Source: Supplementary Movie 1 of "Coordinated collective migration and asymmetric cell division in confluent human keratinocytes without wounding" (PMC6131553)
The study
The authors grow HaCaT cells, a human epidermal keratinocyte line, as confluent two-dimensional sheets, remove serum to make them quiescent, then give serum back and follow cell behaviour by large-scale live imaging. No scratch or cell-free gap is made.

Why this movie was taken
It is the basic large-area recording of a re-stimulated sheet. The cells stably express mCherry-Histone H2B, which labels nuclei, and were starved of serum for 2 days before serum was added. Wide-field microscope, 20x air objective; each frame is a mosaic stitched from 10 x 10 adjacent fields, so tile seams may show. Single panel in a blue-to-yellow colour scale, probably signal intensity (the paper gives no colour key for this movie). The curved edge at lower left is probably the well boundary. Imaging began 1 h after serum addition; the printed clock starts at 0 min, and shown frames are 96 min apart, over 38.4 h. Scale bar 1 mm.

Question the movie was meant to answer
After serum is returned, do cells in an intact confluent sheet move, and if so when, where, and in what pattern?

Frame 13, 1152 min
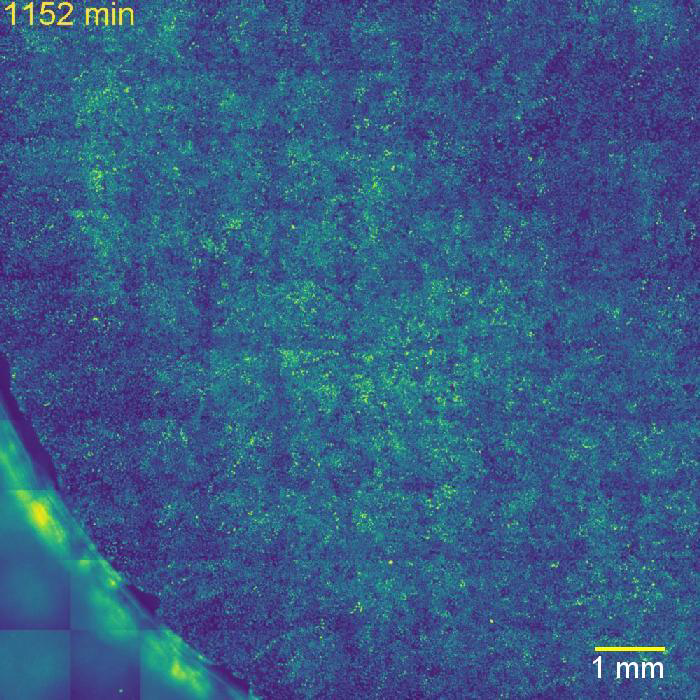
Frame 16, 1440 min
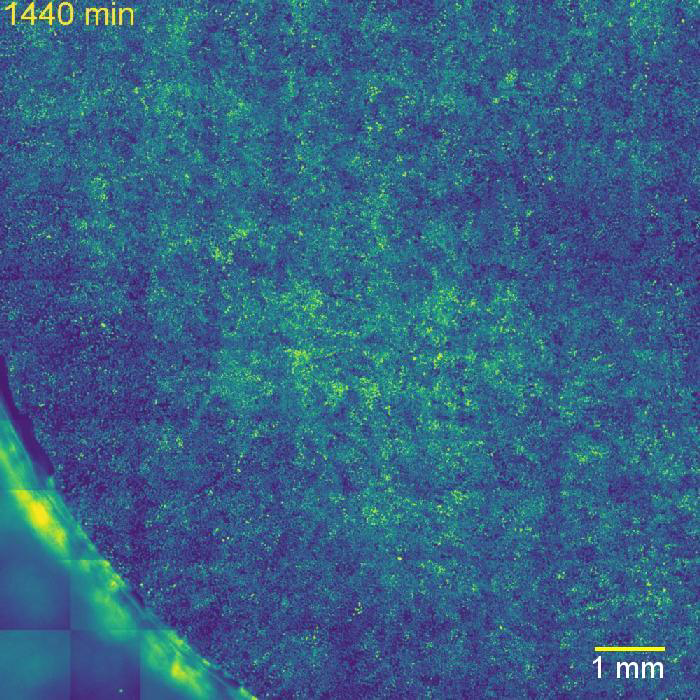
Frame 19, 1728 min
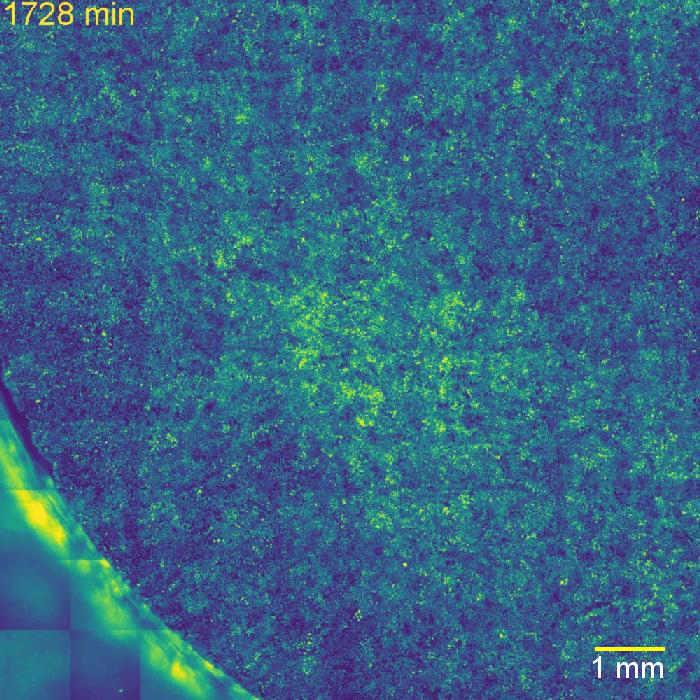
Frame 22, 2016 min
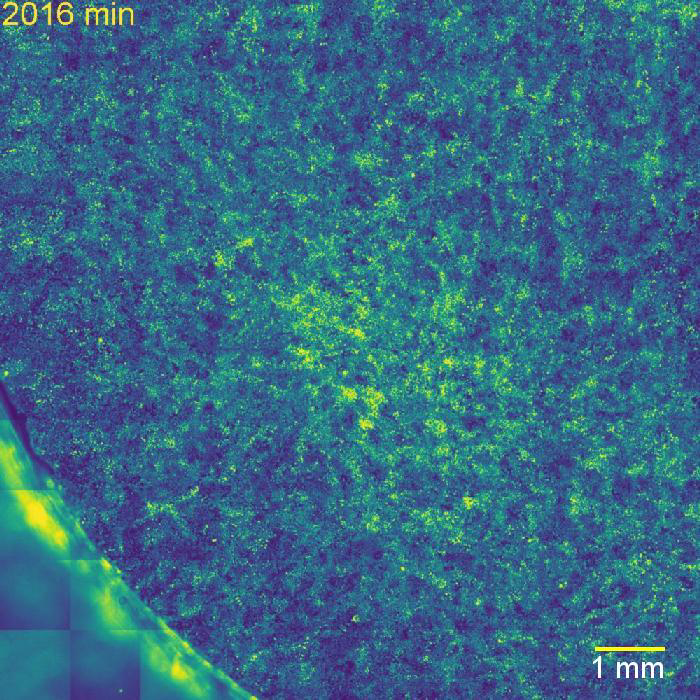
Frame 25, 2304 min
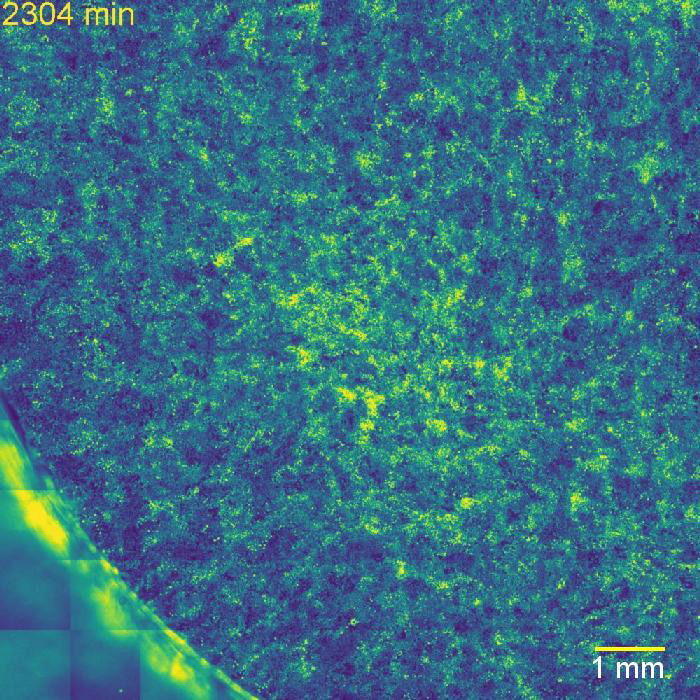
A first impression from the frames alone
A mottled network of dense clumps and dim gaps sharpens as flow stops. Seen: from about 1536 min nuclear clumps brighten in place and dim gaps between them become clearer, while long-range displacement falls to little more than a cell width per interval. The notes find this at centre, mid-sheet and near the wall, without change in area of tracked patches. Inference: a fluid-to-solid transition may be followed by fine-scale pattern formation such as short-range compaction, local division or the start of stratification. Reporter accumulation or focus drift could also raise contrast.

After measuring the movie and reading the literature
Skin-cell sheet turns patchy as flow stops
In one movie of one serum-awakened sheet of skin cells, the nuclear signal gathers into bright clumps and dim gaps roughly 0.1-0.2 mm across as the flow dies away, which resembles a dense-and-sparse pattern already described in the same cell line, although the cause was not tested here.

What could not be tested comes first. Nuclei are about one pixel wide, so density was never counted; there is no depth information and no perturbation; and no other opened movie (0 of 4) covers the late period at a suitable scale. Cause and mechanism are therefore inferred, from one sheet.

The observation itself stands. After serum returns, the sheet flows at up to about 57 um/h and slows below one pixel per 96 min by frame 22. Relative contrast at 58-115 um filter scales stays near 6.5 % through frame 15 and climbs to 10.1 % by frame 25, while the finest contrast falls from 13.7 to 12.0 %. All 53 of 53 squares rise. Gain, offset, blur or histogram changes alone do not give this.

Two refinements matter. Clump tissue still moved about 108 um after frame 17, so 'in place' holds only from about frame 20-21. And the clumps are not wholly new: followed back with the tissue they are recognisable at frame 14 (r 0.55-0.64 with smoothed flow, 0.12 with displaced flow). They are amplified later, the clump/gap ratio rising from 1.72 to 3.03, without a change in correlation length.

What brightens them is open. Gaps spread by 12.5 % and lose 13 % of signal, but clumps converge only 4 % and gain 52 %, against 18 % for the sheet. Relative fine texture falls inside clumps (0.256 to 0.179), which suits crowding or piling more than brighter nuclei, though packing, defocus or compression could look alike. Mitoses rise at the same time (Fig. 1c), so arrest and division cannot be separated.

The paper plots slowing and mitosis but not the patchiness in anything I read. The closest precedent, PMC11258421, shows confluent HaCaT sheets forming dense and sparse areas, losing them a day after medium change and regaining them by two days. I favour re-emergence of that pattern, at about 50 %. One result counts against it: after two days of starvation the first frame is only weakly patterned (coarse/fine ratio 0.59, against 0.84 at the end), where a starvation pattern should be strong. In other movies starved wells were patchier in intensity in 2 of 2, but in density in 1 of 2.

What is left as new is modest: flow and patchiness seen together, with weak clumps carried along and amplified as flow fades. A fluid-to-solid cause and stratification remain unproven.

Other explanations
Contributors can overlap, so these do not sum to one.
R1 Piling or early layering in clumps, ~40 %. For: fine texture relative to mean falls in clumps, 0.256 to 0.179 (f17-f25), against 0.283 to 0.266 in average areas; convergence too small; 1 hazy pile in 1 of 2 serum panels (Movie 3), with a bright hazy area also passing through Movie 2. Against: absolute fine texture in clumps rises slightly (28.5 to 30.9); tight flat packing, local defocus or video compression could lower it; no z data.
R2 Local division, ~35 %. For: mitotic fraction rises from about 1 % at 24 h to 4 % at 28 h after serum (Fig. 1c), matching onset at clock 24-27 h (25-28 h after serum). Against: gaps lose signal; no local counts. Timing cannot separate R2 from arrest.
R3 Brighter nuclei, ~15 % as main cause. For: peak nuclear brightness rises in 4 of 4 Movie 3 panels, most with serum (86 to 143); sheet mean rises here. Against: uniform brightening leaves relative contrast unchanged, and brightening of the same nuclei should keep clump fine texture constant. Patchy expression is not excluded.
R4 Display, focus or seams, ~5 %. Gain, offset or histogram matching keep coarse/fine near 0.54; blur raises that ratio but not coarse contrast (7.2 %). An offset plus blur could mimic the averages, and was not simulated; it would not explain gaps dimming while the mean rises.
R5 Old heterogeneity merely frozen, ~10 %. For: traceable to f14 and constant length. Against: amplitude grows in moving coordinates after f17.

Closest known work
Nearest: PMC11258421 (opened in passages), 2024. Same: confluent HaCaT; self-organised dense and sparse areas; obscured 1 day after medium change, back by 2 days; removed by serum; needs adherens junctions; linked to differentiation and stratification. Differs: nuclei counted as density there, only signal here; no long-range flow arrest measured. It cites the source paper. Left as new: flow and patchiness recorded together over a sheet of about 10 mm, with weak clumps carried by the flow and amplified as it slows, in one movie. 
PMC9371707 (opened in passages): same group; flow thickens and densifies HaCaT sheets at the well centre by 23 h; well-scale, not mottling. 
PMC11023523 (opened in passages): polar ordering of the same sheets; no late mottling in the passages read. 
PMC13768340 (opened in passages): MDCK layers stratify by dispersed nucleation and growth; an analogue only. 
PMC6131553: source, opened.

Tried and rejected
Nearest-colour inversion of the display was distorted by video colour; replaced by luminance. Gain, offset, blur and histogram matching, each alone, did not reproduce the change. Flow-overfitting checks: flipped unrelated frame r = 0.07; displaced flow r = 0.12 at f14. Nuclear counts in Movies 2 and 3 gave no rise in density contrast to 24.5 h; small fields that stop before or at onset, so uninformative. The corner outside the well varied 104 to 84 to 102, so absolute brightness is not trusted. My first report gave r 0.60-0.68 for smoothed flow; corrected to 0.55-0.64. It also left out the sheet-wide divergence, the constant correlation length and the weak pattern at f1; all now stated.

